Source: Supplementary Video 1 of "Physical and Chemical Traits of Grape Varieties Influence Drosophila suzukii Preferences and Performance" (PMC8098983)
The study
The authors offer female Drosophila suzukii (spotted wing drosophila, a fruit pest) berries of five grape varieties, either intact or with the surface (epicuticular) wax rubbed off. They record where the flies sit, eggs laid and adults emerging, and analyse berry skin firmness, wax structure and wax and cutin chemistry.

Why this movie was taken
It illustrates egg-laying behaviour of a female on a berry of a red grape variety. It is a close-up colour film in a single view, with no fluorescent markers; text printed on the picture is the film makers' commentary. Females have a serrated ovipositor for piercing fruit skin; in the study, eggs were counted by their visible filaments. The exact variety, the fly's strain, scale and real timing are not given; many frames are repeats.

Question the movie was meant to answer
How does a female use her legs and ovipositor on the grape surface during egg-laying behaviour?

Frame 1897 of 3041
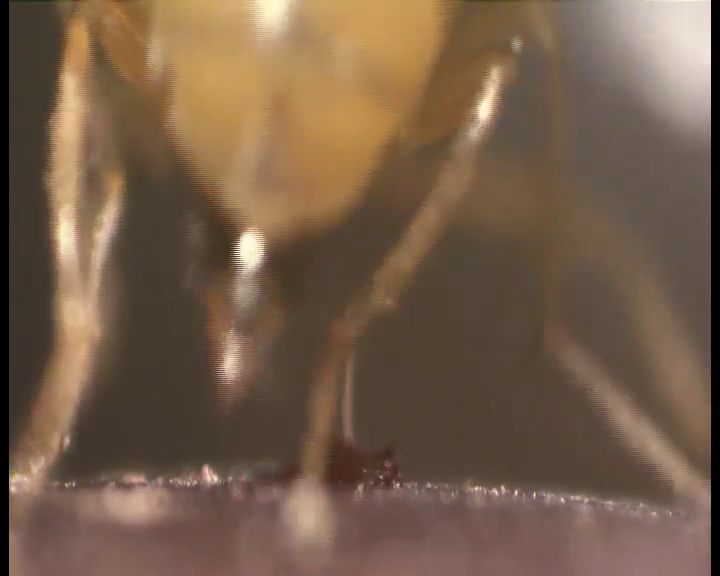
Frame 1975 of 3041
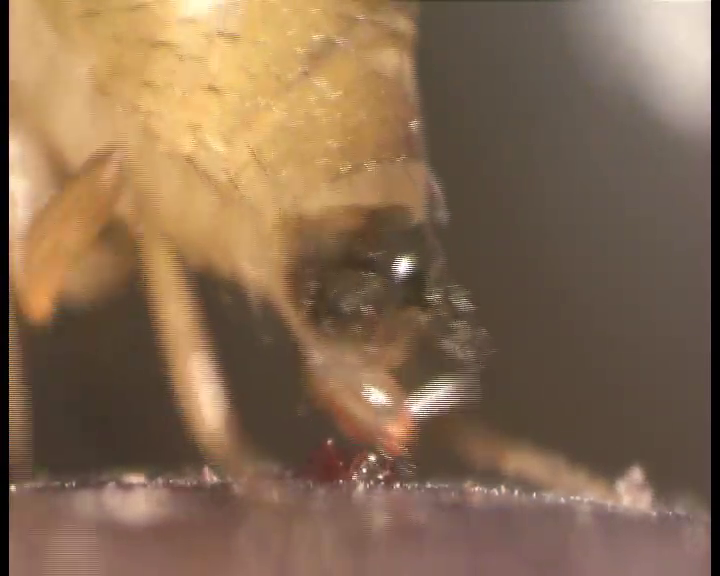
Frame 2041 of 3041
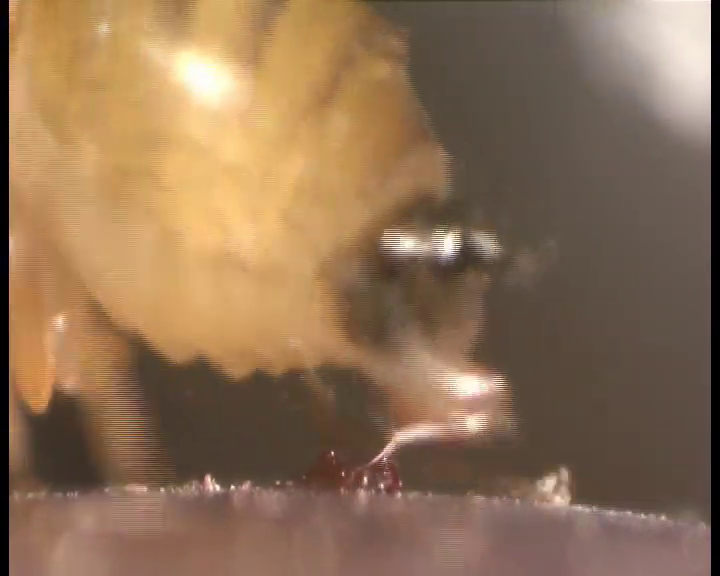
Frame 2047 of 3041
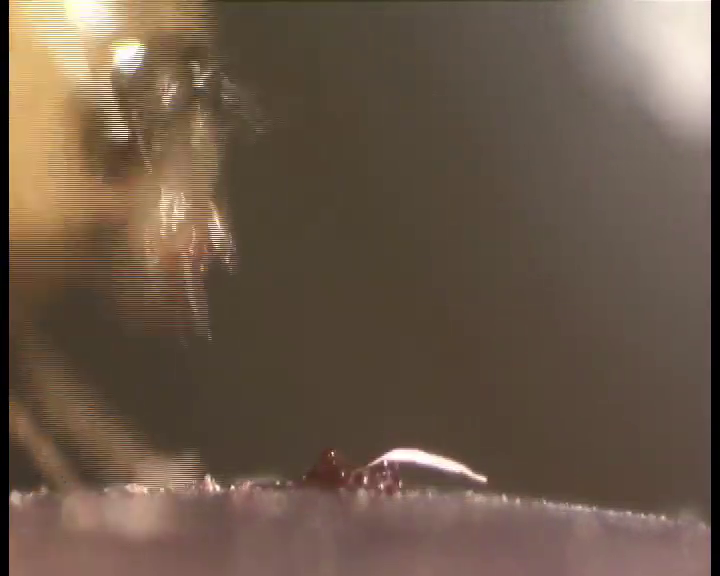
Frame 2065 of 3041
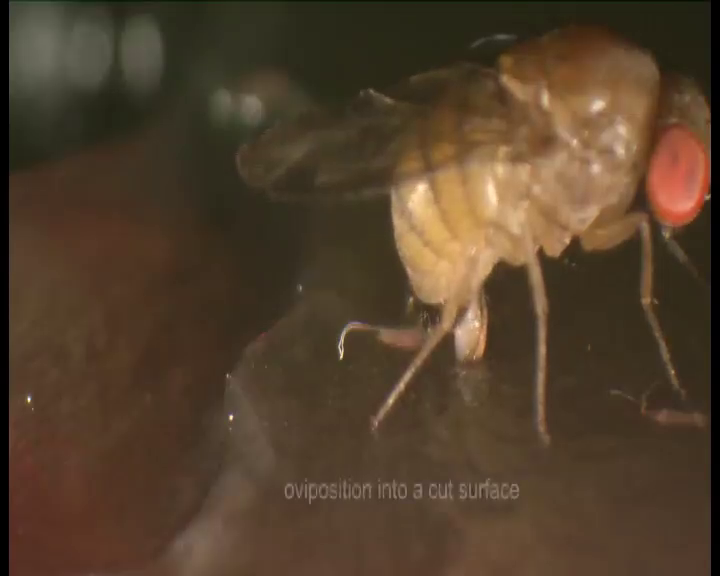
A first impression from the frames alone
Female brings her valves back to the cut after withdrawal, and the strand is dragged by them. Frames: the valves hang free at 1897, contact the debris again at 1969-1975, and pull a strand into an arch at 2041 before release at 2047. No renewed twisting or clear reinsertion is seen. Inference: she could be wiping off juice, checking the egg, tucking the filament or depositing a mark; accidental adhesion is the simplest reason for the dragging. This contact phase is not in the background.

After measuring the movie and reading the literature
Fly returns and bends her egg's filaments over
In one filmed egg laying, a spotted wing drosophila pulled out of a grape leaving her egg's breathing filaments upright, then brought her ovipositor back and swept them over, so that they lay almost flat when she left; why she did so is untested.

What cannot be tested comes first. This is one event in one female, the paper has no other movie, and the reason for the act cannot be determined from it.

What is seen: a Drosophila suzukii egg carries breathing filaments that stay outside the fruit. In the film's one completed laying through intact grape skin, the female withdraws and leaves the filaments standing free, at 88-90 degrees in 7 of 7 kept frames (1891-1927). So the 'strand' is not glue stretched between fly and fruit. Similar strands attached to eggs in two other scenes support its identity.

She then turns and brings the valves back over the debris from about 1933; the filaments are still upright at 1951. Contact is certain from 1969, when the valves deflect them. They are swept right (1969-1981), bent into a hoop under the valves (1987-2005), partly hidden by a leg (2011-2035), lifted with the valves (2035-2041) and released by 2047. In 3 of 3 later frames they lie at 11-14 degrees. The skin barely moves and no cut is found inside the event. The first reader's observation is confirmed; adhesion can explain the final lift, but not the active return or the first sweep.

Evidence against a special act: return occurs in 1 of 3 layings, although the slow-motion clip is a weak negative. In the cut-surface scene a filament falls flat with no ovipositor contact (2347-2371), so flat filaments do not prove tucking. The press is not a still hold. One failed attempt that can be followed shows no return, which is too few to decide.

A further probe or renewed laying posture is the most likely cause (45%), since repeated ovipositor contact is described in this species (PMC6549446) and extra burrowing after expulsion in D. melanogaster. But no insertion or second egg is seen. Wiping is possible; marking has only analogy with tephritid dragging, while D. suzukii marks come from both sexes and may be microbial.

The source paper uses the film for slipping tarsi and slow piercing, and for counting eggs by 'vertically inserted and visible' filaments. Here filaments of an apparently laid egg end nearly flat, though still visible, so any effect on counts is speculation. Figures 1-4 and the supplement show no such behaviour. I found no report in the open papers searched. The test is to film many layings and failed punctures on intact berries, scoring return, filament angle and any second egg.

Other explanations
(a) Wiping the valves: 22%. For: glistening granules on the tip at 1951-1975, rearward swipe. Against: Drosophila grooming is described by leg or as grooming after lifting.
(b) Purposeful flattening or tucking: 13%. For: 88-90 to 11-14 degrees in 1 event. Against, first: in the cut-surface scene the filament falls from steeply raised (2347) to flat (2365-2371) in about 18-24 file frames with no ovipositor contact, so flatness needs no special act; 2 other layings show no return; she partly lifts the strand at 2035-2041; the press is not steady. The counter-point is that here it stood upright for at least 36 file frames until contact.
(c) Marking or deposit: 10%. For: host marking is supported by assay in D. suzukii; tephritids drag the ovipositor after laying. Against: marks come from both sexes and may be microbial; no deposit seen.
(d) Egg checking: 5%; no evidence separates it from probing.
(e) Accidental adhesion or snag as cause of the return: 5%. The filaments were free in 7 of 7 frames before she returned. Adhesion remains a good explanation for the lift at 2035-2041 only.
(f) Edit or drift: under 2%.

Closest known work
Nearest: PMC6549446 (opened by passages): 11 D. suzukii microbehaviours around laying, including repeated ovipositor contact, expulsion with filaments left visible, and rare grooming. Same: ovipositor contact as an action. Left as new: contact after expulsion that bends the standing filaments of the egg just laid, in one event; its supplementary videos were not seen and may contain it.
PMC10244180 (opened by passages): D. melanogaster detaches, lifts, grooms and rests; some extra burrowing after expulsion; different species and agarose.
PMC7884846 (opened by passages): D. suzukii host marking by assay; no ovipositor-drag source found in passages.
PMC8147262 (opened by passages): tephritid ovipositor dragging after laying; similar gesture, different family.
PMC9331688 (opened by passages): membrane round the vulva, probably what is exposed here; anatomy only.
PMC7890486 (opened by passages): nothing matching.

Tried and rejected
Strand as glue stretched by the valves: rejected, it stood free at 1891-1927. My earlier 'quiet, sustained hold': withdrawn, local motion shows only partial stillness. Contact at 1933-1963: downgraded to overlap, possible contact. Flattening as proof of purpose: rejected, a filament falls flat unaided at 2347-2371. Debris flattened or deposit left: red-pixel count confounded by fly parts, no claim. Duration in seconds: not recoverable. Splice inside the event: none found, with the 1885-1891 caveat. Searches found no report; open-access text only.

